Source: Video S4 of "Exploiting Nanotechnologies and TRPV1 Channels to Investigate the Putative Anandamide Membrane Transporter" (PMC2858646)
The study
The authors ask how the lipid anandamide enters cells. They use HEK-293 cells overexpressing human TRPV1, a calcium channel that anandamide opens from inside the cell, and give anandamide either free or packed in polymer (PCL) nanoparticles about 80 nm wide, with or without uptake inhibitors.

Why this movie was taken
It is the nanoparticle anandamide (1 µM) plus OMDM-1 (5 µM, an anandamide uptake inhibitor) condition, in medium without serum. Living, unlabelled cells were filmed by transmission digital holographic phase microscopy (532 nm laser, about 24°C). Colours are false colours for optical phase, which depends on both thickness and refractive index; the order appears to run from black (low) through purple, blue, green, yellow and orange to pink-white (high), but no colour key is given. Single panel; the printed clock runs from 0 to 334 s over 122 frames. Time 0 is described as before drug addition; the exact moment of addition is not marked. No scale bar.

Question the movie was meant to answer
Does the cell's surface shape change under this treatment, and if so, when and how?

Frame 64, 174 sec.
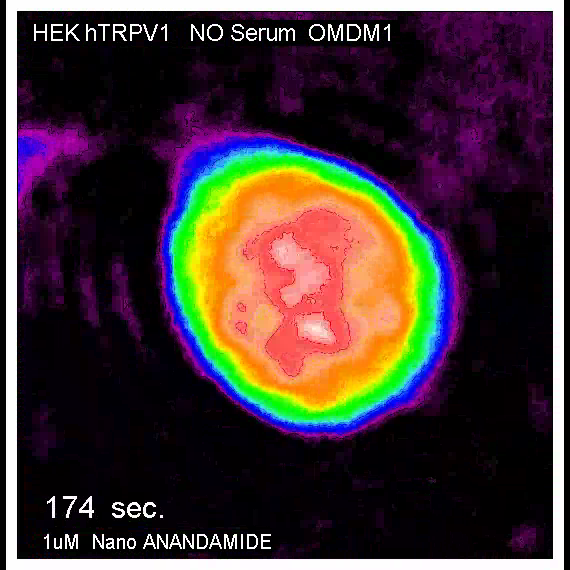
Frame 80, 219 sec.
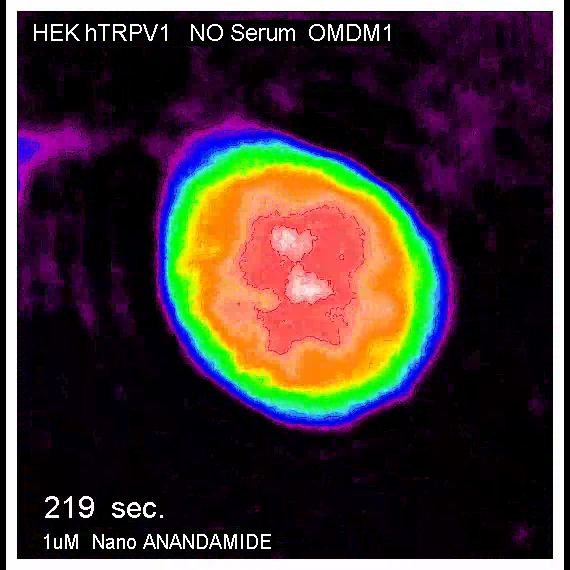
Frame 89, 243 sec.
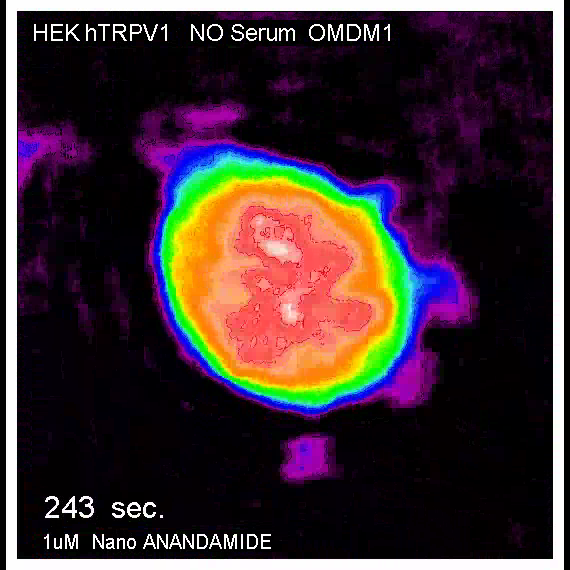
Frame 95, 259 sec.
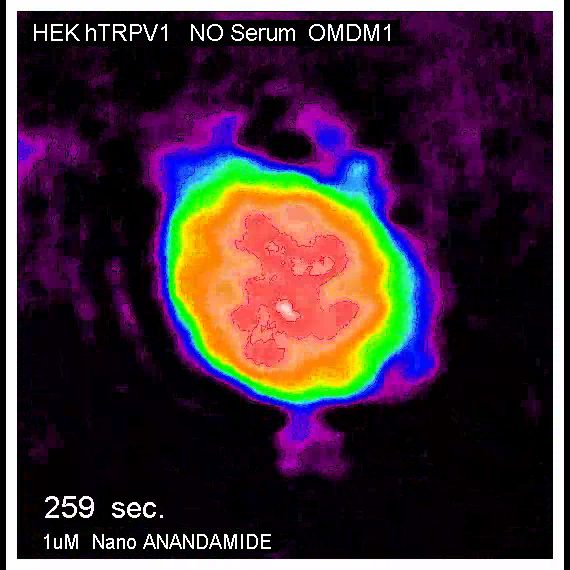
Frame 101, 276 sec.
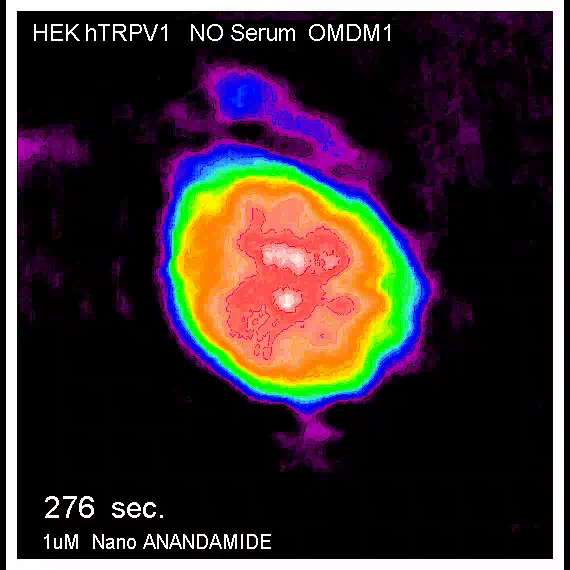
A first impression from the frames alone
After a long quiet period, contraction comes before blebbing and both develop within about 10-15 s. The cell keeps a smooth rim for more than 200 s. Its body then draws in from about 233 s, a single point stands out at 239 s, and several bulges are present by 243 s. If nanoparticle anandamide were leaking steadily into the cell, a graded change might be expected. An all-or-none onset suggests a threshold, such as a calcium or cortical-tension limit, or an endosome suddenly releasing its load. The order also fits myosin-driven pressure causing the blebs better than passive swelling. The cause is inferred: calcium was not measured and the addition time is uncertain.

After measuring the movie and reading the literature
Bulging burst sits on a film joint
In this one cell the outline starts to draw in at most one or two frames before the first point appears, a lead close to measurement noise and not clearly repeated in the other films, and the sudden burst of bulges falls exactly where two recordings seem to have been joined.

The cell keeps a smooth outline for nearly four minutes, then draws in and bulges. Does contraction come first, and is the onset a sudden, threshold-like event?

The order is only weakly supported, in one cell. After background correction the outer contours decline at 233 s and more at 235 s, before a point is measurable at 239 s. But the 235 s value (z about -3) was matched once or twice in 80 quiet frames, and the loss passes the whole quiet range at all three outer levels only when the point is already present. A painted 4-pixel bump would have been detected at 230-235 s, so a large bulge did not come first; a smaller one could have. Inner contours lag or show nothing.

The other movies do not settle it. In S1 beads swell while the body shrinks. In S3 area falls before the big bulge, but only back to its first-frame value, with small bumps already present. S2 hides its onset behind a title card. So clear contraction-first is 0 of 2 testable other movies.

The suddenness does not hold up. The printed clock advances exactly 50 s per 18 frames in all 86 pairs that stay on one side of frame 88/89, and 48-49 s in all 18 that cross it; from frame 89 it repeats the movie's opening readings plus 243 s. The largest tested area step is the same step, and interior and background change there too. The Methods say movies were assembled from recorded series. A second sequence probably begins at frame 89; how much time is missing, if any, is unknown.

In this cell most early bulge area (85-88% at 243-245 s) lies where the cell had recently been, with clear outward growth from 248 s. S3 does not share this: its first large bulge stands well outside the rim.

The paper already plots the delay, about 200 s for this condition, and for free anandamide shows the response needs TRPV1 and outside calcium. Population calcium rises within some 10-20 s of nanoparticle addition, so late endosomal release is not needed to explain the wait, though it was not tested in single cells. Myosin pressure with a threshold is known in other blebbing cells and ROCK-dependent blebbing in HEK293 cells; neither was tested here.

Conclusion: the late response is the paper's own result. Retraction and protrusion begin within a few seconds of each other in this cell; the cause, the order in general and an all-or-none burst are unproven. Anyone timing onset from this movie should know of the joint.

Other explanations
(a) Contraction truly first, myosin pressure then blebs, as the first reader proposed: about 25%. For: frames 85-86 decline (z down to -3.3) with no bump above the quiet range; a synthetic 4 px bump would have been seen. Against: a quiet frame reaches -3.7; inner levels silent; not clear in S1 or S3; myosin not tested.
(b) Threshold burst within 10-15 s, joint cosmetic: may overlap (a), about 20%. For: one point is present at 239-241 s before the joint; a threshold cortical tension for bleb growth is described in PMC3989058. Against: the biggest step is the joint. Ordinary interior change needs 5-7 frames (14-19 s) in the first segment and over 10 frames in the second to reach 0.953, though fast contraction could do it too.
(c) Sudden endosomal release: about 5%. Population calcium rises within roughly 10-20 s of nanoparticle addition (Fig. 5B; without OMDM-1); free anandamide also takes 200-300 s; labelled particles are already in cells at 1 min (Fig. 4B). A single-cell late release was not measured.
(d) Passive swelling first: about 5%. Projected area and summed index fall, but volume is unknown.
(e) Early draw-in only display, focus or stage effect: about 15%. Against: one-sided, background-corrected, and the edge-slope area falls (z -2.4 at frame 85, -5.4 at 88). For: comparable single-frame dips exist in the quiet period.
Percentages are rough and overlap.

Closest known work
Nearest: PMC2858646 (source, opened). Same late extrusions, latency, TRPV1 and calcium dependence. Left as new: only a 1-2 frame hint that retraction starts before the first extrusion in one cell, and the clock/image break at frame 88/89.
PMC3989058 (opened, passages): blebs driven by pressure from cortical myosin, threshold tension. Same proposed mechanism; migrating cells, not TRPV1-HEK.
PMC3443220 (opened, passages): receptor-triggered blebbing in HEK293 cells, ROCK inhibitor blocks the linked microparticle release and blebbing; substance P/NK1R rather than TRPV1, and microparticle release does not need the calcium rise.
PMC5996173 (opened, passages): TRPV1-linked cell death, citing TRPV1 bleb formation (Pecze 2013, Wu 2014, not opened); 24 h exposure, no contraction order.
PMC5425256 and PMC3179504 (abstracts only, not opened): Rho-ROCK contraction with blebbing in infected cells; rapid ROCK-dependent blebbing in astrocytoma cells.

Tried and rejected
Earlier claim that contraction clearly came first in S3: dropped, because frame 1 area equals the 'contracted' area and small bumps overlap in time. Earlier claim that S1 shrinkage from 11.4k to 9.5k px measures contraction: partly background, which rose to 10.5 in frame 9; only low-background frames are compared now. Raw fixed-level areas alone: rejected for flicker. First footprint test gave false fractions of 1.00 because hole filling included the panel border; redone in a check. A check returned no output. Stage registration failed: the neighbour patch varies with background and some matches hit the search limit. Missing time at the joint cannot be measured: the printed clock allows about 2 s, but its start value could be true or assigned. Printed clock jumps also occur in S1 (126 to 150 s) and S3 (49 to 57 s).

